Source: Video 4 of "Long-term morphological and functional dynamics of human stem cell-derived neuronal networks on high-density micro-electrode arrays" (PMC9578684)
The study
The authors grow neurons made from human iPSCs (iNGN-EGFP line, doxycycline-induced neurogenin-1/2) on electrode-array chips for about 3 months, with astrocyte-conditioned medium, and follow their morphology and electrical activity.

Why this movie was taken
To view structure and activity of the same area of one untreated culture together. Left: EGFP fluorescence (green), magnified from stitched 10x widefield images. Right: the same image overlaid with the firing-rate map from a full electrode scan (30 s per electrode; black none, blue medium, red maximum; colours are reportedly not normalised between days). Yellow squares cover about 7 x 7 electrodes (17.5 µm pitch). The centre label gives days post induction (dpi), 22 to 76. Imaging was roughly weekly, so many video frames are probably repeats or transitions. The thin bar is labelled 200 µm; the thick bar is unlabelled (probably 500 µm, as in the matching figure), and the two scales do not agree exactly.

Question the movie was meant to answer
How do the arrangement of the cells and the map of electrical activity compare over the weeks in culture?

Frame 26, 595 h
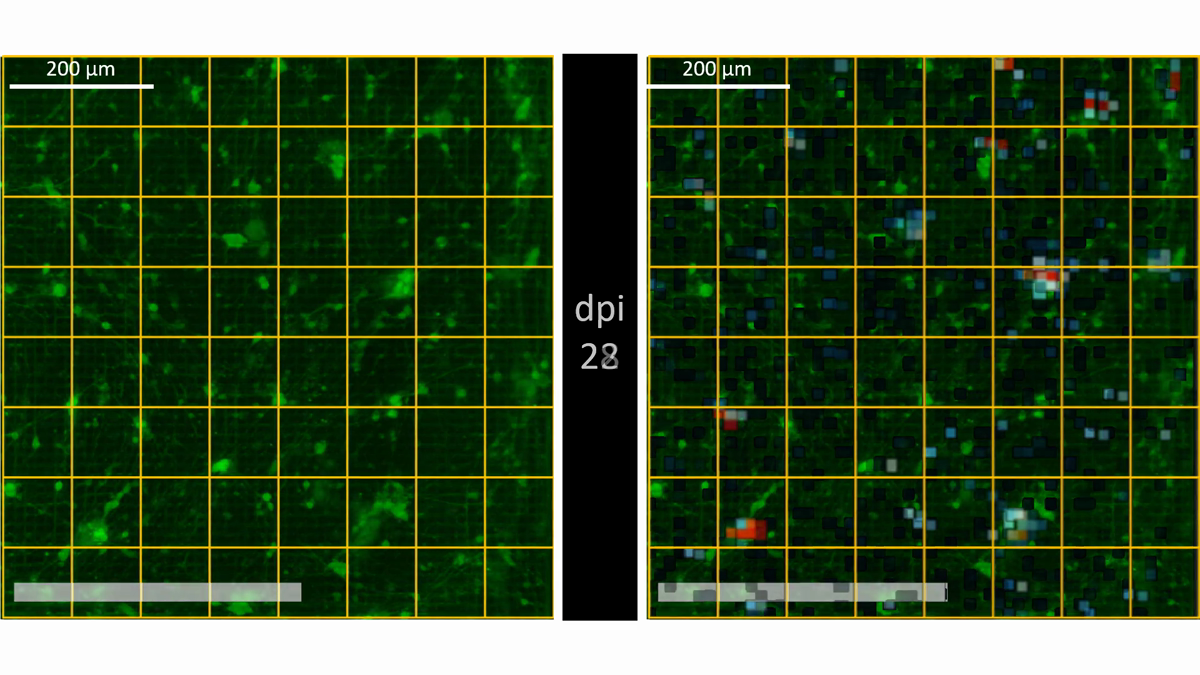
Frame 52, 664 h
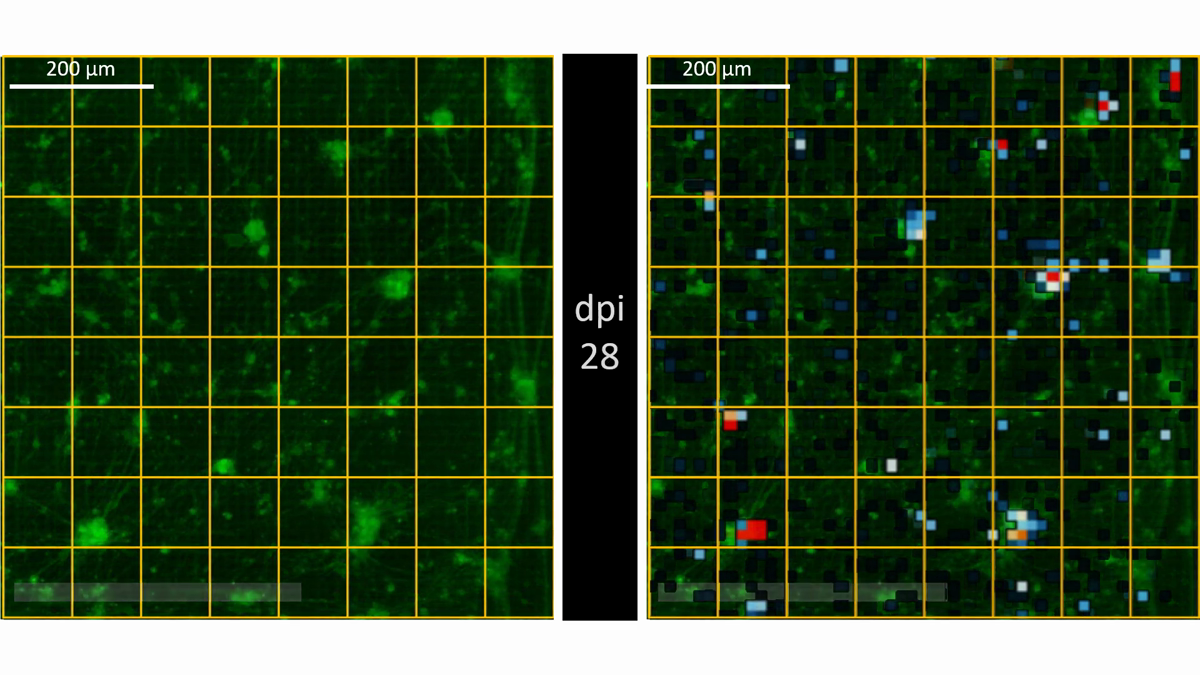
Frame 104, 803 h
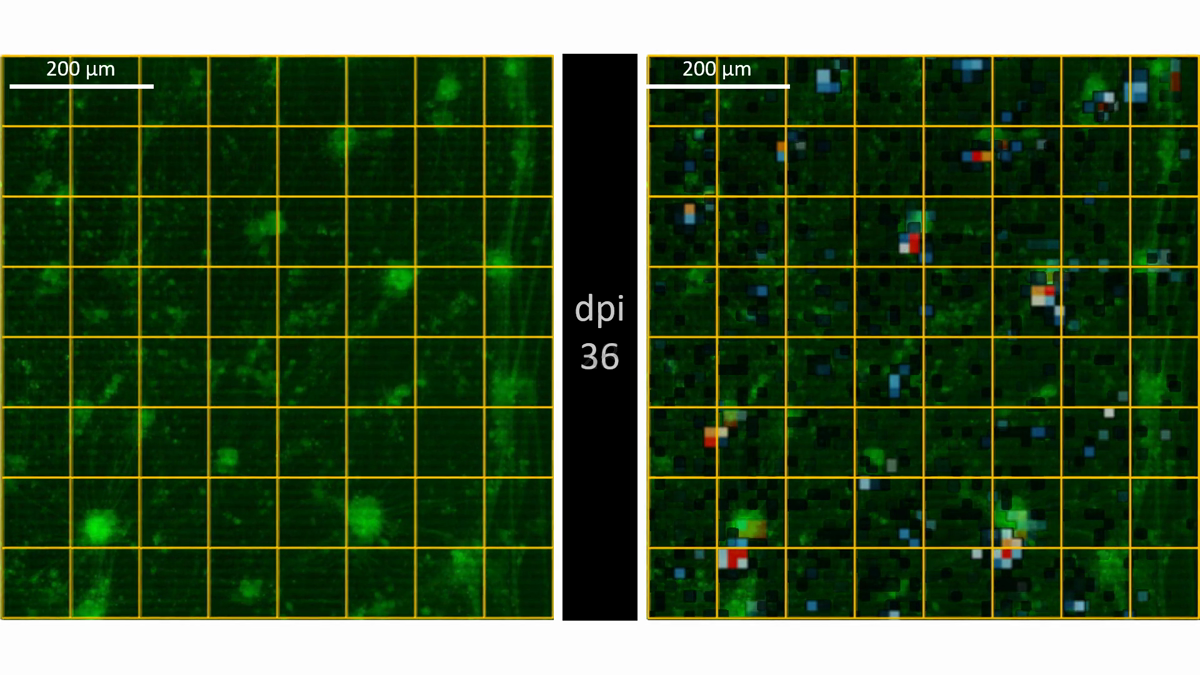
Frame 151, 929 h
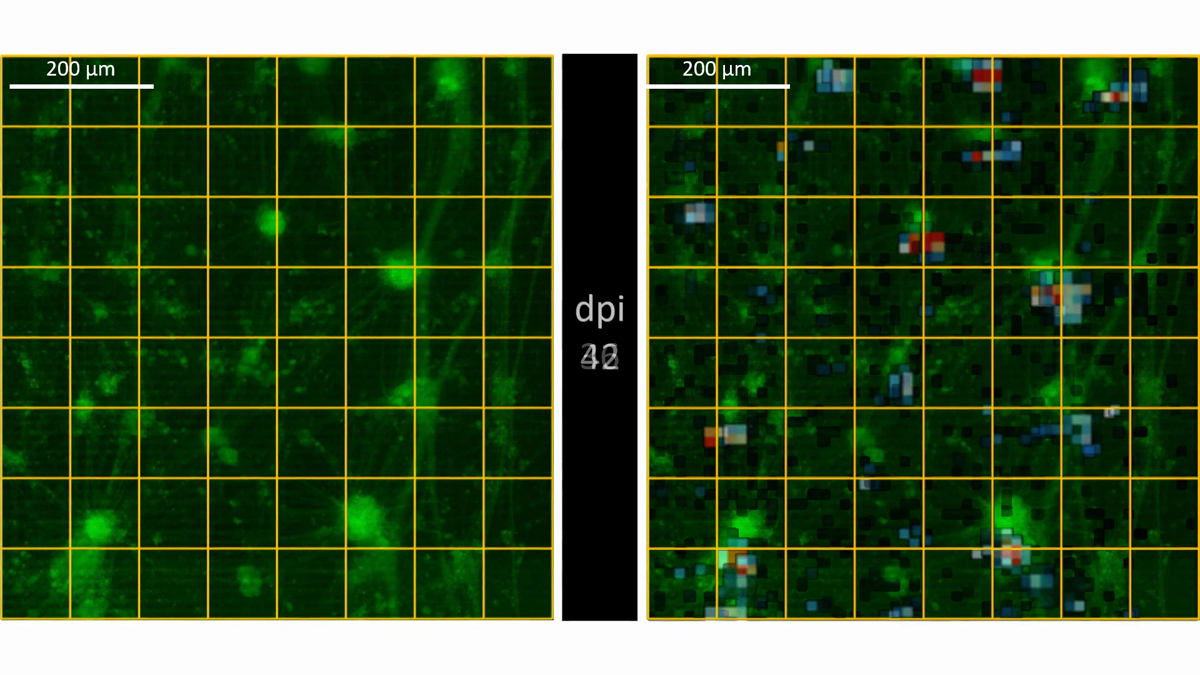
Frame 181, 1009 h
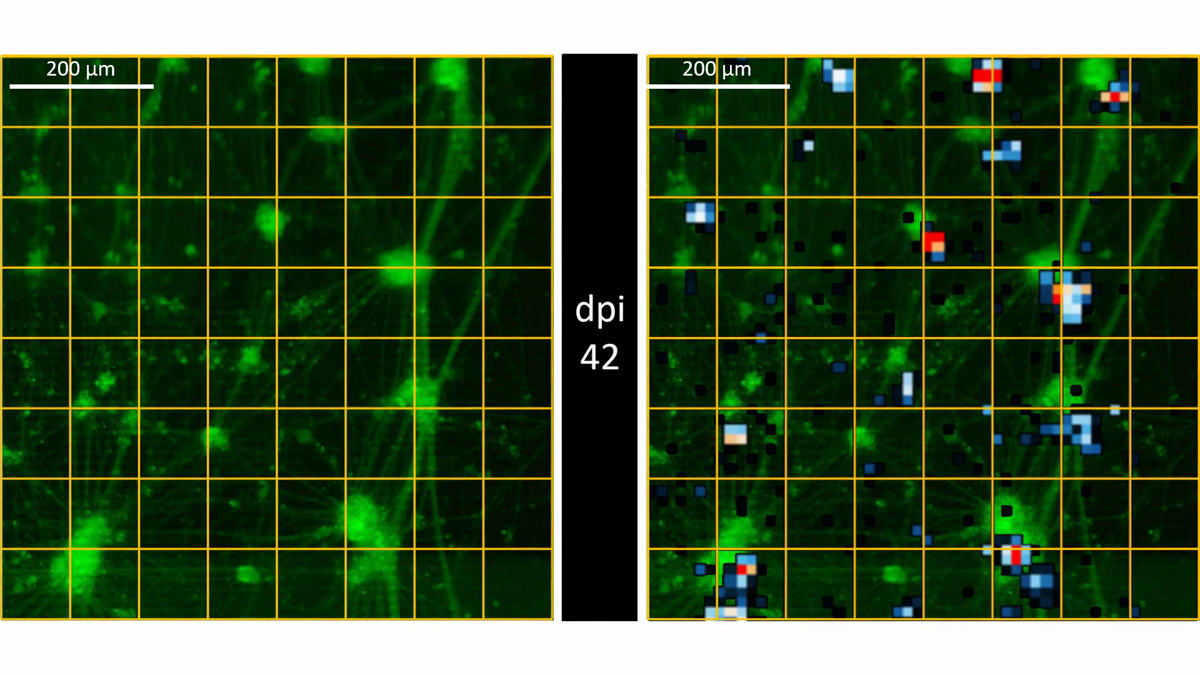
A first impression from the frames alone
An edge clump lost its detectable firing before it was displaced. Seen: the upper edge clump has an active patch of about ten electrodes at 28 dpi. It is almost silent at 36 dpi although its EGFP stays bright and in place. By 42 dpi the edge clumps lie about 120 µm further inward and are associated with active patches. Inference: loss of electrode contact, as the bundle lifts or its attachments loosen, may come before sliding, so electrical silence could be an early sign of detachment. Temporary loss of excitability or synaptic drive is an alternative. The rule is not general, because the cluster right of centre moved between 55 and 69 dpi while keeping a top-rate core. This is one clump seen in weekly samples.

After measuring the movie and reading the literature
One edge clump quietened, but not a warning
One clump of neurons at the chip's edge almost stopped giving detectable spikes a week before it slid inward to an already active cluster, but most other clumps that slid had not gone quiet first, so silence is not shown to be an early sign of detachment.

What cannot be tested comes first. Whether this clump lifted off the chip needs spike amplitudes, depth images and finer time sampling, and none exist here. The only available test, whether loss of signal precedes movement, gave no clear support.

Neurons in this culture gather into clumps strung along bundles that frame the electrode array. Between 36 and 42 dpi the right-hand bundle slides inward. One clump on it had an active patch at 28 dpi, was nearly silent at 36 dpi, and then moved about 140 um in the image.

The quietening is real. In the raw activity movie the clump falls from 12.1 Hz over about six electrodes to 0.5 Hz, and an automatic measurement agrees (12.6 to 0.6 Hz). Display scale is too small a change to explain it. But the green and activity layers are offset differently on each day; at the corrected site a block of faint cells remains, so silence was probably not complete. By 42 dpi the clump has reached a cluster that was already active, so its recovery is not shown.

If silence were an early sign, clumps about to slide should lose signal more often. Over five week-pairs, 2 of 35 clumps that next moved more than 60 um had lost their patch, against 9 of 236 that did not (p=0.64); the target clump is one of the two. Of nine edge-bundle clumps, five fired more before sliding and four less, but only this one fell by more than two thirds.

Some results lean the other way. Three of five clumps on the right-hand bundle fell, and a neighbour beside it lost its patch. The four clumps that lost signal between 28 and 36 dpi later moved further, median 83 against 37 um (p=0.21). The smallest window gives 3 of 32 movers against 8 of 221 (p=0.15). A correlation in this week (rho about -0.3) weakens with stricter tracking, which leaves only five movers, and is absent or reversed later. All counts come from one chip and are small, so a modest or local link is not excluded.

The favoured, inferred reading is ordinary turnover of detectable firing, or a quiet 30 s scan, which the authors name as a drawback. The paper plots these panels in Fig. 2 without mentioning the loss; Fig. 3 and Supplementary Figs 1 and 3 add nothing on it. A related study already reports mobile clusters moving in and out of electrode range (PMC9581577). What is left as new is one ambiguous clump.

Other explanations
(a) Contact loss as the bundle lifts, before sliding: about 15-20% for this clump, under 5% as a general rule. For: steep loss over the whole patch, several quieter clumps on the same right-hand bundle, the correlation above, and three of six chips detached in this study. Against: 33 of 35 movers had kept their patch; the correlation weakens with mutual tracking (rho -0.04 to -0.26, all p>0.1, n 33-46) and is absent in three later week-pairs and reversed at 42-49-55 dpi (rho 0.35 to 0.48, p<=0.01). Strict tracking keeps only 5 movers, so it is weak as a negative.
(b) True fall in excitability or drive: not separable from the best reading. Network-wide bursts appear mainly from about 49 dpi (Fig. 3C), so loss of shared drive at 36 dpi is less natural (inferred).
(c) Display scale: rejected. Misregistration: real, but only faint cells lie at the corrected site.
(d) Moved beyond the array: unlikely; it moved inward on to mapped electrodes.
(e) Patch at 28 dpi wrongly assigned: under 10%; corrected position agrees within about one electrode.

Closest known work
PMC9581577 (opened in passages) is nearest: clusters of human iPSC-derived neurons 'remain highly mobile throughout culture, and often move in and out from the effective recording range of electrodes', and small clusters fuse. Same: mobile clusters whose detectability comes and goes. Differs: 60-electrode arrays at 200 um spacing, astrocyte co-culture, no order of silence then slide. PMC9578684 (source, opened): same clump and maps; reports movement and moving activity, not silence first. PMC5478281 (search opening only): axon tension and bundling, no electrical claim in the opening seen. Left as new: one clump that quietened on a dense array about a week before sliding, with no cause shown. Five searches showed no paper on signal loss predicting clump movement.

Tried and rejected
Display scale as the cause; misregistration as the whole cause. First whole-chip test (28 px window) is not used: it missed the target clump because the window took in its active neighbour (it gave 2 of 30 movers lost). Repeated with a smaller window and regional offsets, which found the clump, then over five week-pairs and three window sizes. Near-black cells at 42 and 49 dpi not used because dark background is confused with them. Identity of L3 and L4 is by eye. The other lost mover (5.8 to 0.1 Hz, 116 um) was not checked by eye and may be a tracking error. Videos 5 and 6 not opened (a different array, no activity map described; selected-electrode rasters).

